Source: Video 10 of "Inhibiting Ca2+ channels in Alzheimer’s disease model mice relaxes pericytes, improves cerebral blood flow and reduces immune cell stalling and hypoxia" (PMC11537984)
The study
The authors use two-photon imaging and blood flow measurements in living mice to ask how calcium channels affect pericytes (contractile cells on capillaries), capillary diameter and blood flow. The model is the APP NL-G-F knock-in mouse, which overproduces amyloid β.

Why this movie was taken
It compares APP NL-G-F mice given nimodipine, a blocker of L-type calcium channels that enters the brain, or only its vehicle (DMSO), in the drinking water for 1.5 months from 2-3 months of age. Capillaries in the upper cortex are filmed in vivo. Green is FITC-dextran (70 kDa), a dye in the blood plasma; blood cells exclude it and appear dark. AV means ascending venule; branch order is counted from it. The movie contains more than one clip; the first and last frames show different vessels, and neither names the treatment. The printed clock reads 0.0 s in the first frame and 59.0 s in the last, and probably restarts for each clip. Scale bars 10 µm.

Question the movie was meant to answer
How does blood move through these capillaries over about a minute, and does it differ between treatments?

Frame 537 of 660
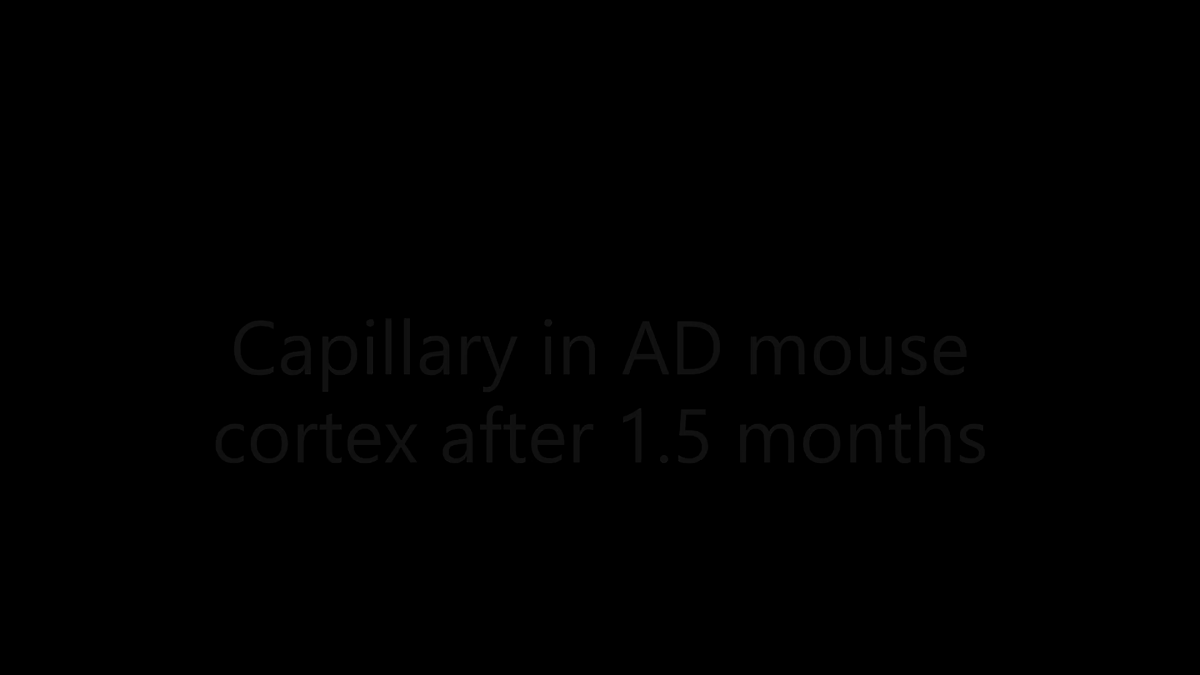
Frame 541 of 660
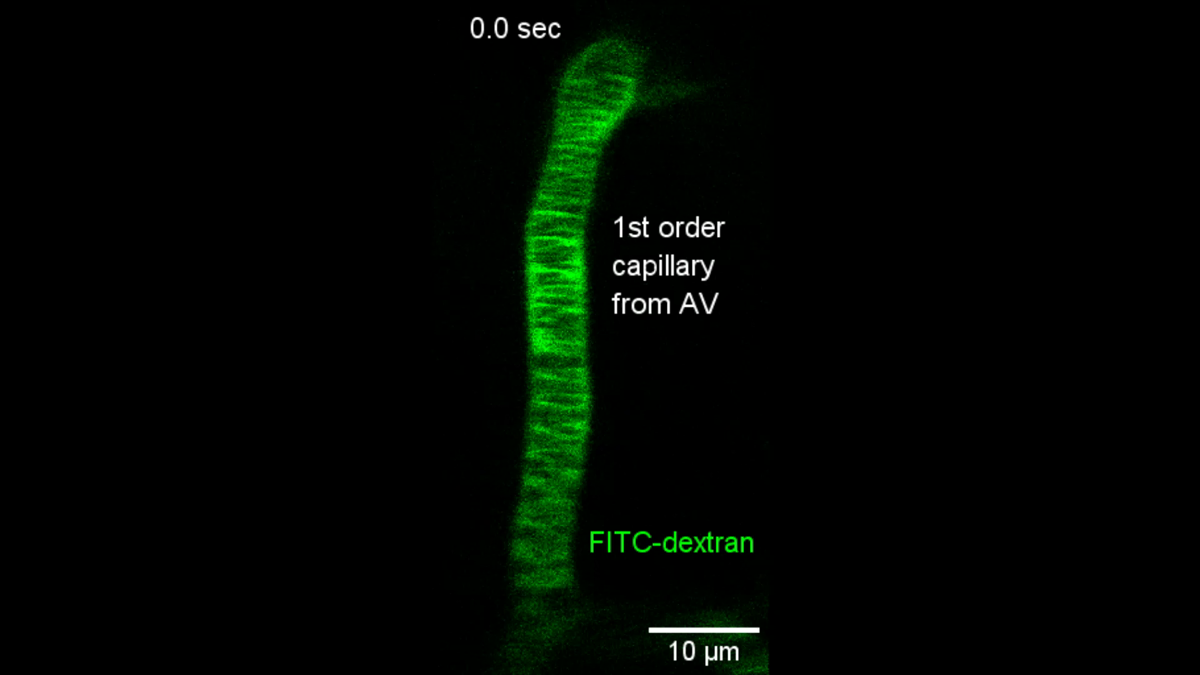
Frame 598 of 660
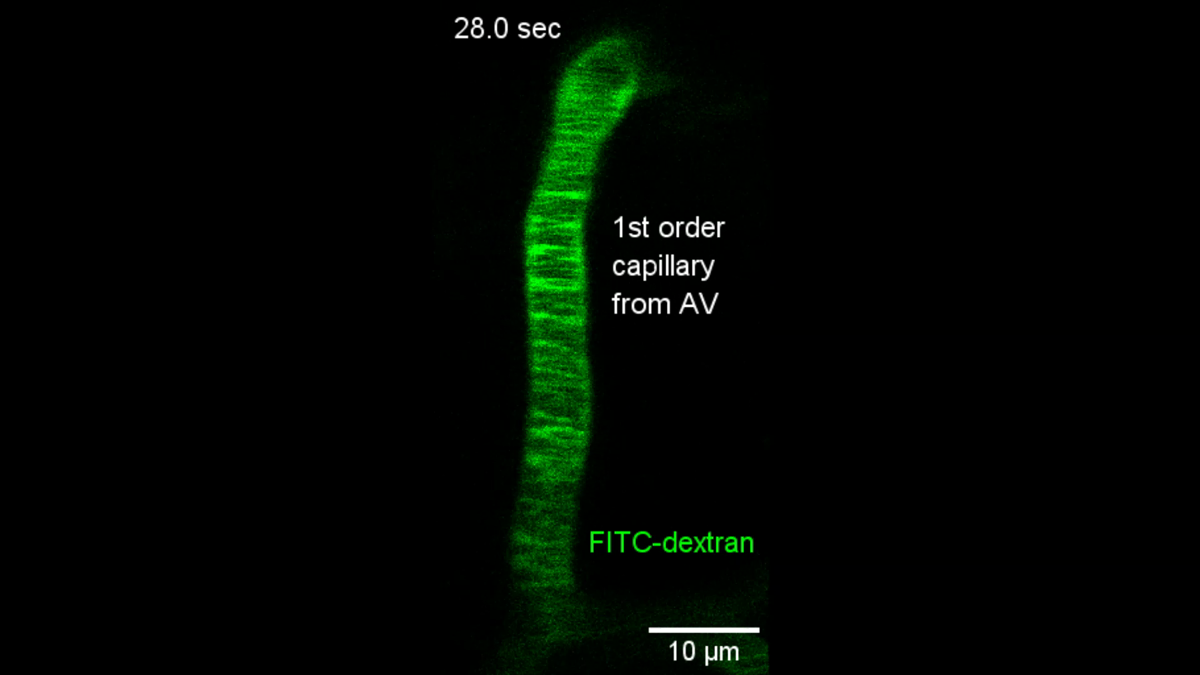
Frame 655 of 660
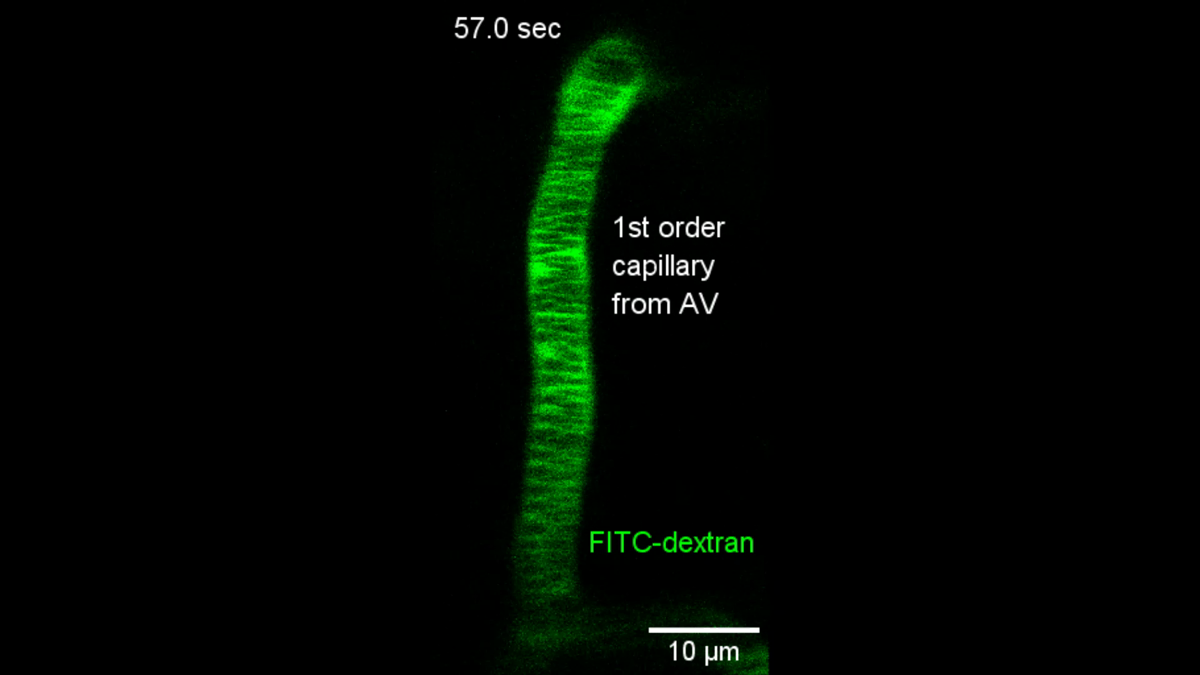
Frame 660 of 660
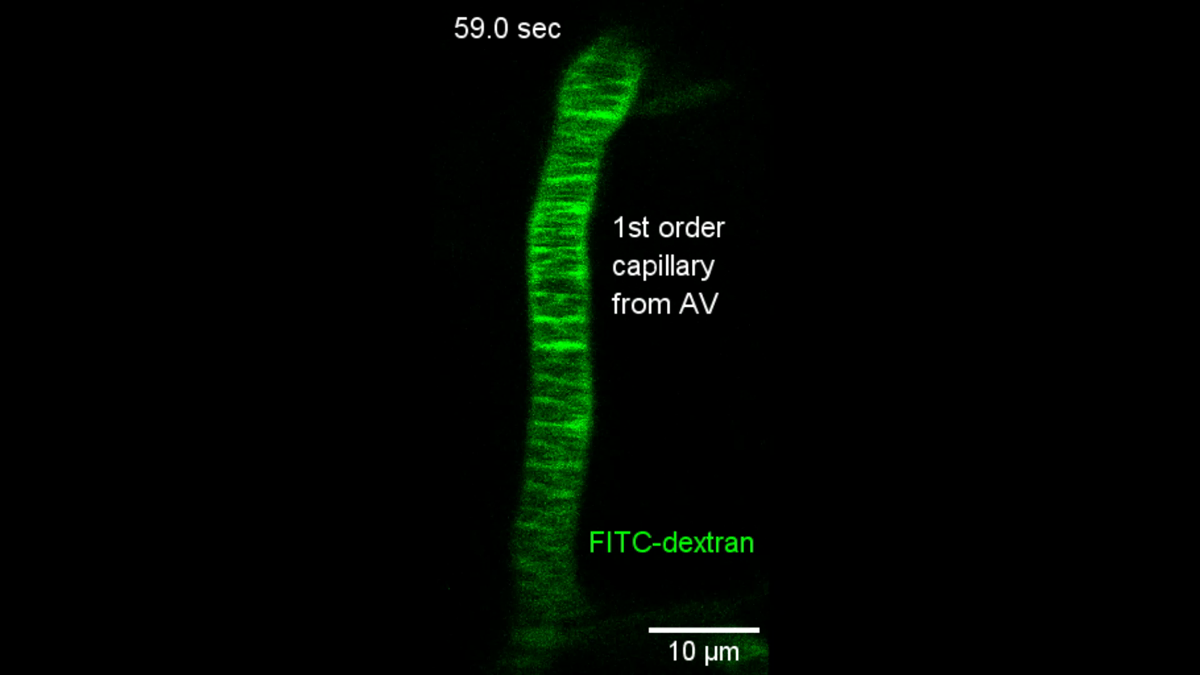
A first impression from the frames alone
Plasma-rich stretches repeatedly end at a sharp front, with cell-rich blood always on the same side. Seen in frames: at 21, 27 and 46 s a dextran-bright stretch ends abruptly and dimmer, cell-rich lumen follows, each time on the side away from the bend. The edge sits at a different place each time. The notes list similar abrupt endings at 15, 24 and 58 s, and dye-poor bands just past plasma-rich stretches at 30 and 49 s. Established knowledge: a slow leukocyte can have plasma-rich blood ahead and a train of red cells queued behind. Inference: the vessel runs nearly along the slow scan axis, so when cells are fast each image is partly a time record. If scanning starts at the bend side, the order is plasma first, then packed cells. That fits a leukocyte-led train, or a brief upstream hold-up that then releases, passing without stalling. The treated vessel may therefore be meeting would-be plugs and clearing them. The far segment is dimmer in general, which could bias the apparent polarity.

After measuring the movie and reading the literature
Plasma pockets ending abruptly before denser blood
In one brain capillary of a nimodipine-treated Alzheimer's-model mouse, the four strongest of 60 one-second images show bright, cell-poor blood ending sharply with crowded blood below it, but whether a slow white blood cell causes this, and whether the drug matters, is untested.

What cannot be tested comes first. The movie carries no leukocyte label, line scan, flow direction or scan direction, and has no matched vehicle vessel with flow. So a white cell as the cause, and any effect of nimodipine, are untested.

What is seen is a short list of events in one capillary. Transverse dark bands differ in every one-second image, so each picture is partly a time record (inference). After dividing by static brightness, four of 60 images (21, 30, 46, 49 s) show a bright stretch, 1.3-1.7 times local mean, dropping to 0.4-0.9 within 25 rows. Against random positions the bright side is exceptional in three of four and the following dim stretch in two of four; two open onto an unusually long black band. Among the strongest fronts the direction is biased: 6 to 1 (p=0.125), 6 to 0 or 7 to 0 depending on window, and sharp edges 18 to 6.

"Always on the same side" is too strong. Ordinary steps are balanced (22 to 24; 8 to 9), one joint test gives 4 to 4, the finest scale has the opposite sign, and long dark bands in general do not follow bright plasma. Of the reader's other examples, 27 s is modest, 58 s weak, and 15 s lacks a bright edge. In the vehicle clip a branch capillary has 15 to 14 edges, while the venule trunk has a weak fine-scale bias of the same sign.

The favoured reading is uneven single-file flow behind a slower leader, about 50%; a leukocyte in at least one of the two dark-band events, about 35%. Video 9 supports half of this. Plasma ahead of the labelled neutrophil was bright in three of three passages, but blood behind it was denser than typical in none (0 of 4 snapshots), and unlabelled images there show no broad bias. Those cells were slow or stalled, so the comparison is imperfect. Random plasma gaps remain a close rival, about 35%.

The physiology is known: PMC5871877 describes red-cell depletion downstream of slow leukocytes and accumulation upstream, citing older intravital work. The source paper plots stall duration (Fig. 6c, Extended Data Fig. 8g) and shows a neutrophil with plasma ahead (Fig. 5f); it does not describe trains in treated vessels in what I read. Nothing new is established. Line scans with labelled leukocytes in both treatments would decide it.

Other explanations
1. Random plasma gaps from uneven red-cell spacing, with no leader. For: balanced ordinary steps, 4 vs 4 in the 25/25 test, 6 vs 1 only p=0.125. Against: 6 vs 0 and 7 vs 0 in two of the joint tests, 9 vs 0 sharpest edges. About 35%.

2. Imaging bias that gives the same polarity in any vessel. For: in the vehicle clip the venule trunk has strong negative skew at 9-20 rows (p<0.001; amplitude below 0.5, no edge over threshold) and the upper branch a small one (p=0.01 at 12 rows, p=0.05 at 20). Against: the branch has 15 down vs 14 up sharp edges. It may explain part of the fine-scale skew. About 10%.

3. Movement or a gain step within a frame. Flat background, no common shift direction; axial movement not tested. About 5%.

4. Static dimness of the far end. The four events survive division by static brightness; a rank test agrees at 12 rows (p=0.017) but not at 25-45 rows (p=0.45, 0.11). Rejected as sole cause of the four.

5. Upstream hold-up that releases: cannot be separated from the train family here.

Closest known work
Nearest opened: PMC5871877 (opened at matching passages). It states that a leukocyte filling a capillary flows slower than red cells, depleting red cells downstream and accumulating them upstream, citing Schmid-Schoenbein et al. (rabbit ear) and Sinclair et al. (rat cremaster, bat wing), and that upstream accumulation could separate leukocyte gaps from mere plasma pockets. Same: the proposed ordering. Differs: human nailfold, absorption contrast, no AD, no drug. Left as new: only that the pattern might occur in a nimodipine-treated AD cortical capillary, unproven here.
PMC7763965 (opened at passages): leukocytes counted as visual gaps in nailfold.
PMC11537984 (source, opened): labelled neutrophils with plasma on the venule side (Fig. 5f, Video 9).
PMC10495839 (opened at passages): short capillary stalls; no train order in those passages.
PMC6516827 and PMC8842443 (opened at passages): retinal single-cell flux; no train order in those passages.
PMC6508667: could not be opened.

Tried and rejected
Changed after checking: (a) my first report said blood behind the neutrophil in Video 9 was dimmer in 3 of 4 snapshots; that was relative to static maximum. Relative to typical flowing blood it is not denser in any of 4, so the train template is only half supported and probabilities were lowered. (b) I said an unlabelled black gap was visible at frame 424; a threshold search in images 421, 437 and 439 found none, and that search was not validated on a visible gap, so the claim is withdrawn. (c) The largest step is down in every window, but the first four are not all down in every window: at 20 and 30 rows the fourth is up.

Tried: gain step (flat background); repeated frames (none); dark bands generally following bright plasma (p=0.69; only the 30-row, 0.7-threshold subset gave 9 of 10, p=0.049, one of five criteria); long bright runs (17 of 34); removing the four strongest frames (skew p=0.018 at 9 rows, 0.045 at 12, 0.93 at 20); streak tilt (2-3 rows, no flow direction); Video 9 unlabelled images (12 rows p=0.011, small skew 0.07 towards bright on venule side; none at 25-45). First Video 9 script failed on memory. No correction for multiple tests was made.

